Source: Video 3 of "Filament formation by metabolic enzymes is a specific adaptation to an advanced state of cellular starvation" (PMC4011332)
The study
The authors examine how the metabolic enzyme glutamine synthetase (Gln1) is organised in budding yeast (S. cerevisiae) under different nutrient conditions. Earlier work had reported that some metabolic enzymes, including Gln1, can form punctate or filamentous structures in energy-depleted yeast.

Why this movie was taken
To follow Gln1 in living cells when starvation ends. Cells express Gln1 tagged with mCherry from the endogenous promoter; the single greyscale fluorescence channel shows where Gln1 is. Cells were washed with water, kept 4 h in phosphate-citrate buffer of pH 6 to starve them, then given 2% glucose. There is no unstarved or untreated panel. Images in the study are generally deconvolved maximum projections of at least 20 images. One panel, 34 frames, with a printed clock from 5 to 71 min, about 2 min per frame. The caption uses time 0 for both starvation onset and glucose addition; the clock most likely counts from glucose addition. No scale bar is visible.

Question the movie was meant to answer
Does the distribution of Gln1 change after glucose is returned to starved cells, and if so how and when, and do the cells themselves change?

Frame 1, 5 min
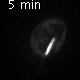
The system is a budding yeast cell leaving starvation, followed through glutamine synthetase (Gln1), which spends ATP to join ammonium to glutamate and make glutamine. Yeast Gln1 is known to work as a ring-shaped oligomer, probably a decamer of two stacked pentamers, normally dispersed in the cytosol of growing cells. Without glucose, glycolysis stalls, ATP falls, and the plasma-membrane proton pump Pma1 weakens, so in a pH 6 buffer the cytosol acidifies. Either change could promote assembly of the enzyme. Glucose should restore energy and proton export within minutes, so the movie tests whether assembled Gln1 is released and whether the cell resumes growth.

At 5 min this cell still holds much of its Gln1-mCherry in one straight, rigid-looking rod, running from near the cell edge deep into the interior, roughly half a cell length. Its straightness and tapered inner end suggest ordered, probably bundled filaments rather than an amorphous clump, though single filaments are not resolved. A dim cytosolic pool remains around darker areas, probably vacuole. The rod's very bright signal prevents judging exactly how the enzyme is divided between the two. No bud is evident, as expected for an arrested cell; with no pre-glucose frame, any disassembly already begun cannot be judged.

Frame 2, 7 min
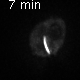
The Gln1 assembly persists about 7 min after glucose return, but it is mobile inside the cell. Its inner end has swung across the cell interior, turning the rod by roughly 40°, while its outer end shifted slightly the opposite way, so that end is not firmly fixed at the cortex. The cell outline barely changes, which argues against simple in-plane rotation of the whole cell. The rod probably drifts in cytoplasm that is fluid enough to let it pivot, perhaps pushed by moving organelles. In a cell of the same study kept starved, a Gln1 rod also swung by tens of degrees between frames 5 min apart, so this mobility need not depend on restored glucose.

The rod now bows gently, its concave side facing a dark region that is probably vacuole, so the earlier "rigid-looking" should be read as stiff but bendable. Its length is nearly unchanged and the cytosolic pool shows no clear gain, so net release of Gln1 is not yet evident, although saturation could hide a small loss. No bud has appeared.

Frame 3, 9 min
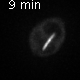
The Gln1 assembly may now be starting to lose subunits, since the rod is clearly dimmer. Most of its length no longer saturates, and it is brightest near the middle and faintest toward the end nearer the large dark, probably vacuolar, region. Its length has not fallen, so any loss looks more like thinning of a bundle, as filaments peel away or release enzyme along their sides, than shortening from the tips. The cytosolic pool shows no matching rise, but released enzyme would be diluted through the cell. Bleaching alone should have dimmed the cytosol in proportion, and it did not obviously do so; a change in focus or tilt could still contribute, so one frame does not settle it.

The rod has swung again, by about 50°, and both ends now lie clear of the cell edge, confirming that it is not anchored at the cortex. It has also straightened, so the earlier bow was probably elastic bending. The dark regions have rearranged too, consistent with moving organelles pushing the rod. No bud is visible.

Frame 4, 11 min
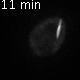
The Gln1 rod is still intact about 11 min after glucose return. It has been carried as a unit from the cell interior to the cytoplasm near one end of the cell, moving over a third of a cell length and turning roughly 25°. It now lies between the dark, probably vacuolar region and the cell edge, with its outer tip near the cortex. Reorganising vacuoles may have swept it there, since the dark regions have changed shape again, but passive drift would look similar.

The rod keeps its length, but about a third of it, toward the cortical tip, is now clearly thinner and fainter than the rest. That step suggests a bundle with fewer filaments at one end, either through uneven loss or because filaments of different lengths were staggered from the start. The whole rod has lost about a quarter of its signal since 9 min, but the cytosolic pool has also fallen, by about 15 to 20%. A frame-wide change such as focus or bleaching could therefore explain much of this step, and release of Gln1 is still unproven. No bud has appeared.

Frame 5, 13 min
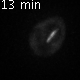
The Gln1 rod is probably now losing enzyme. Its brightest part has dropped by roughly a third since 11 min, while the cytosolic pool has not dimmed and looks marginally brighter. Bleaching or a loss of focus should have lowered both, so this pairing favours release of Gln1 into the cytosol, though the cytosolic gain is close to the frame-to-frame variation.

The thin end is still on the same side, but it is fainter and its tip is harder to follow. The rod is now about a fifth shorter, its first clear shortening, either because the few filaments there are disappearing first or because the rod has tilted in depth. The uneven thickness has survived another reorientation, which supports a real difference in filament number rather than focus. The bundle is probably thinning along its sides while its sparse end is lost.

The rod has also turned about 25° and moved back into the cell interior among rearranged dark, probably vacuolar, regions, so its position near the cortex was transient. No bud is visible.

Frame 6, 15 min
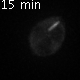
The Gln1 rod continues to lose length as well as thickness. It is about a tenth shorter than at 13 min, a smaller step than the one before, and its peak is modestly dimmer. The faint, thin tip has gone, leaving two blunter ends. This fits the sparsest part of the bundle disappearing first, with its few filaments dissolving or breaking off, although no separate fragment is visible. Tilting in depth could also shorten the rod in projection, but should not by itself dim it, so loss of enzyme is the better explanation.

The cytosolic pool shows no matching rise and may be slightly dimmer, so the marginal gain at 13 min is not strengthened as evidence of release. Dilution and some bleaching could hide the transfer.

The rod has again been carried toward the cell end, turning only about 10°, while the dark, probably vacuolar, regions have become less distinct. It remains one straight, mobile body, so disassembly is gradual. No bud is visible.

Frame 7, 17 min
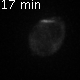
The Gln1 rod is still losing signal but has stopped shortening for now. Its peak is modestly dimmer than at 15 min while its length is essentially unchanged, so the shortening seen then has not continued, and enzyme is more likely leaving along the sides of the bundle. The rod also looks patchier, with a bright segment toward one end and a fainter remainder, as expected if filaments are being lost unevenly. Part of the dimming could still come from bleaching or focus, since the cytosolic pool shows no clear rise.

The rod has turned about 40° and now lies along the cell edge instead of pointing into the interior. The dim interior, probably vacuole, spreads beneath it while cytosolic Gln1 is strongest near the cell periphery, so an enlarging or shifting vacuole may have pressed the rod against the cortex. Earlier cortical contacts were transient, so this need not be anchoring. No clear bud has formed.

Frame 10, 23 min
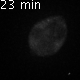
The cell has now taken apart its Gln1 rod, about 23 min after glucose return. By 19 min the rod had left the cell edge and was about a third shorter, although its peak was only a tenth dimmer, so some of that shortening could be tilt. By 21 min only a faint stub less than half its 17 min length remained, near one cell end. No rod can now be followed, only a faint dot near the cortex that may be a remnant or noise. The visible length therefore drops quickly at the end, but the rod's total signal had been falling by roughly 30% every 2 min since 9 min, a half-life of 3 to 4 min. The absolute loss was largest early, so the end looks less like a sudden collapse than the last of a steady fractional loss, perhaps because each filament has a similar chance of coming apart.

The cytosolic pool is brighter than at 17 min by about 15%, which bleaching cannot explain and which is compatible with release of Gln1. It only regains its level at 5 to 9 min, however, so a frame-wide change is not excluded and no net gain is shown. Restored ATP or cytosolic pH could drive disassembly, but neither is measured. The cell is barely larger. A faint shoulder shows at one pole at 21 min, too weak to call a bud.

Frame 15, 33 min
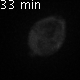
The cell now keeps its Gln1 dispersed and may be resuming growth. The faint cortical dot seen at 23 min is gone by 25 min, so it was either the last scrap of rod or noise, and no rod or lasting focus re-forms through 33 min. Disassembly therefore looks complete and stable while glucose is present, as expected if restored energy or pH removes the condition favouring assembly. The cytosolic pool stays level or dims slightly, so there is no sign of strong new Gln1 synthesis, though bleaching could mask a small gain.

A small, dim bulge sits at one cell pole in every frame from 27 min, while the mother cell hardly changes size. It lies where the faint shoulder showed at 21 min and could not be made out at 25 min. It is probably an emerging bud, faint because it holds little cytoplasm, but a neighbouring out-of-focus structure is not excluded until it enlarges. If it is a bud, it began within minutes of rod loss, and the 21 min trace leaves open that the two overlapped. Dark, probably vacuolar, regions keep rearranging, crowding Gln1-bearing cytosol toward the periphery.

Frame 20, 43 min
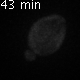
The cell has resumed growth and is building a bud, so the tentative reading at 33 min is now confirmed. The bulge becomes a small, distinct sphere by 35 min and its diameter grows by about half by 43 min, to just over a quarter of the mother's length, with a narrow constriction at the neck. Its volume has therefore roughly tripled. The mother hardly enlarges, as expected in budding yeast, where polarised actin directs secretory vesicles mainly to the bud. Budding this soon after 4 h without glucose suggests the cell was probably arrested close to bud emergence rather than needing a long G1 growth period.

Gln1 fills the bud diffusely at about four-fifths of the mother's brightness, so the dispersed enzyme is mobile enough to pass through the neck and the daughter inherits it in soluble form. No lasting rod or focus forms in either compartment; faint specks in the mother come and go. The cytosolic signal is level or slightly dimmer, again giving no sign of strong new synthesis. Rod loss was complete before the bud clearly enlarged, but this order does not show that it was required.

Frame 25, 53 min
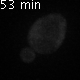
The cell keeps investing in its daughter. The bud grows steadily from just over a quarter to about a third of the mother's length, and its diameter rises by roughly a quarter to a third, which for a near-sphere means that its volume about doubles in 10 min. It stays round with a narrow neck, so new membrane and wall are being spread over its surface rather than concentrated at a tip. The mother's outline hardly changes, so visible growth remains confined to the bud.

The bud's diffuse Gln1 signal stays only slightly dimmer than the mother's, so its total Gln1 must rise as it swells. Because the bud is still less than a tenth of the mother's volume, diffusion through the neck could supply this with little cost to the mother, and new synthesis need not be invoked. The mother's slight dimming could equally be bleaching. Its dark, probably vacuolar, regions continue to shift, and no Gln1 rod or lasting focus returns in either compartment.

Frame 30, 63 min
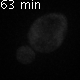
The cell keeps feeding its daughter at a steady rate, and Gln1 stays soluble in both compartments. The bud's diameter rises by nearly a fifth, to about 40% of the mother's length, so its volume grows roughly 1.6-fold. That is a smaller fractional gain than in the previous 10 min, but the surface area added is broadly similar, as would be expected if vesicles bring new membrane at a roughly constant rate. The bud is still near-spherical, the neck remains narrow, and the mother shows no clear enlargement.

The bud's diffuse Gln1 signal now nearly matches the mother's, so enzyme entry is keeping pace with growth. Small dim patches come and go in the bud at 57 to 61 min, perhaps organelles that exclude Gln1, but they are not lasting. The mother has dimmed by about a fifth since 33 min. The bud now holds a little over a tenth of the mother's volume, so sharing Gln1 with it could account for about half of that dimming and bleaching for the rest; new synthesis stays untested. Dark, probably vacuolar, areas in the mother shift mainly away from the bud, pushing cytosolic Gln1 toward the periphery. No rod or lasting focus returns.

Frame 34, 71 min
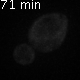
The cell is still enlarging its daughter and has begun to furnish it internally, while Gln1 remains dispersed. The bud's diameter rises by about 15%, to nearly half the mother's length, so its volume grows roughly 1.5-fold in 8 min. That is probably more surface per minute than before, which weakens my earlier suggestion of constant vesicle delivery. The mother's outline hardly changes and the two remain paired, with no evidence of separation.

Within the bud, Gln1 was nearly uniform at 63 min, but by 65 min a dim interior ringed by brighter cytosol appears and the bud's overall signal drops by about a quarter. The dim interior is sharpest at 65 min and persists to 71 min in weaker form, with changing shape, longer than the passing dim patches of 57 to 61 min. An organelle excluding Gln1 has probably entered or expanded there. A vacuole is likely, since in budding yeast myosin V (Myo2) carries vacuole into the bud along actin cables (PMC11586526); a nucleus is not excluded without a marker.

No rod or lasting focus has returned about 50 min after rod loss, so dispersal outlasts the initial response and accompanies growth, though causation remains untested.

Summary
Yeast glutamine synthetase (Gln1) makes glutamine at the cost of ATP. It is normally dispersed in growing cells but can assemble when energy is low. Starvation lowers ATP and, in pH 6 buffer, probably acidifies the cytosol; glucose should reverse both, though neither is measured here. Gln1 filaments are reported to form in a pH- and crowding-dependent way (PMC7358136).

At 5 min this cell, with no visible bud, holds much of its Gln1 in one straight rod, about half a cell length, beside a dim cytosolic pool. The rod drifts and pivots as it loses roughly 30% of its signal every 2 min from 9 min. It shortens from 13 min, is a faint stub at 21 min, and leaves only a doubtful dot at 23 min, gone by 25 min. The cytosol is brighter at 23 min than at 17 min but only back to its starting level, so release of Gln1 is plausible, not shown.

A trace of a bulge shows at 21 min, a probable bud from 27 min and a distinct one by 35 min. It reaches just over a quarter of the mother's length at 43 min and about half at 71 min. Gln1 fills it diffusely until a dim, probably organellar, interior appears at 65 min. No rod returns.

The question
The movie answers the question partly. In this cell Gln1 clearly changes from one rod (5 to 17 min) to a diffuse distribution (25 to 71 min). The cell also changes, producing a bud that is faint at 27 min, unmistakable by 35 min and still attached at 71 min, while the mother enlarges little.

This movie alone does not prove that glucose causes either change: it shows one cell, with no pre-glucose frame, no starved control and an ambiguous clock zero. The study's other movies help. In cells kept starved, rods form and persist to 190 min; in another field given glucose, rods disappear in many cells, mostly between about 15 and 50 min. That supports glucose as the trigger for dispersal. Release of intact enzyme is not demonstrated, and the order of rod loss and budding does not show that budding requires it.

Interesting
1. The rod loses signal at a nearly constant fractional rate, with a half-life of 3 to 4 min, while its length holds at first and then drops. Filaments may leave a bundle independently of one another, so that it thins before it disappears. I am moderately confident of the kinetics, less so of the mechanism, because early saturation, tilt and bleaching contribute. Fast calibrated 3D imaging and electron tomography at set times after glucose could test it.

2. The rod pivots by up to about 50° between frames, crosses the cell and briefly bows. It is therefore unlikely to be stably anchored, and moving vacuoles may push it. A rod in a starved cell of the study swings as much between 5 min frames, so glucose is not needed for this, although starvation is known to restrict the motion of organelles and particles in yeast (PMC4850707). The vacuolar cause is a guess. A vacuole marker and actin disruption would separate pushing, active transport and cytoplasmic fluidity.

3. The bud appears within minutes of rod loss and its first trace may overlap the last of the rod. In the other glucose-treated field, two cells lost their rods by about 50 min yet budded only at about 160 to 180 min, so dispersal does not fix the time of budding. This cell may have arrested near bud emergence. Confidence is low from so few cells. Whi5 and bud-neck markers, ATP and pH sensors, and Gln1 mutants unable to assemble or disassemble could test this.

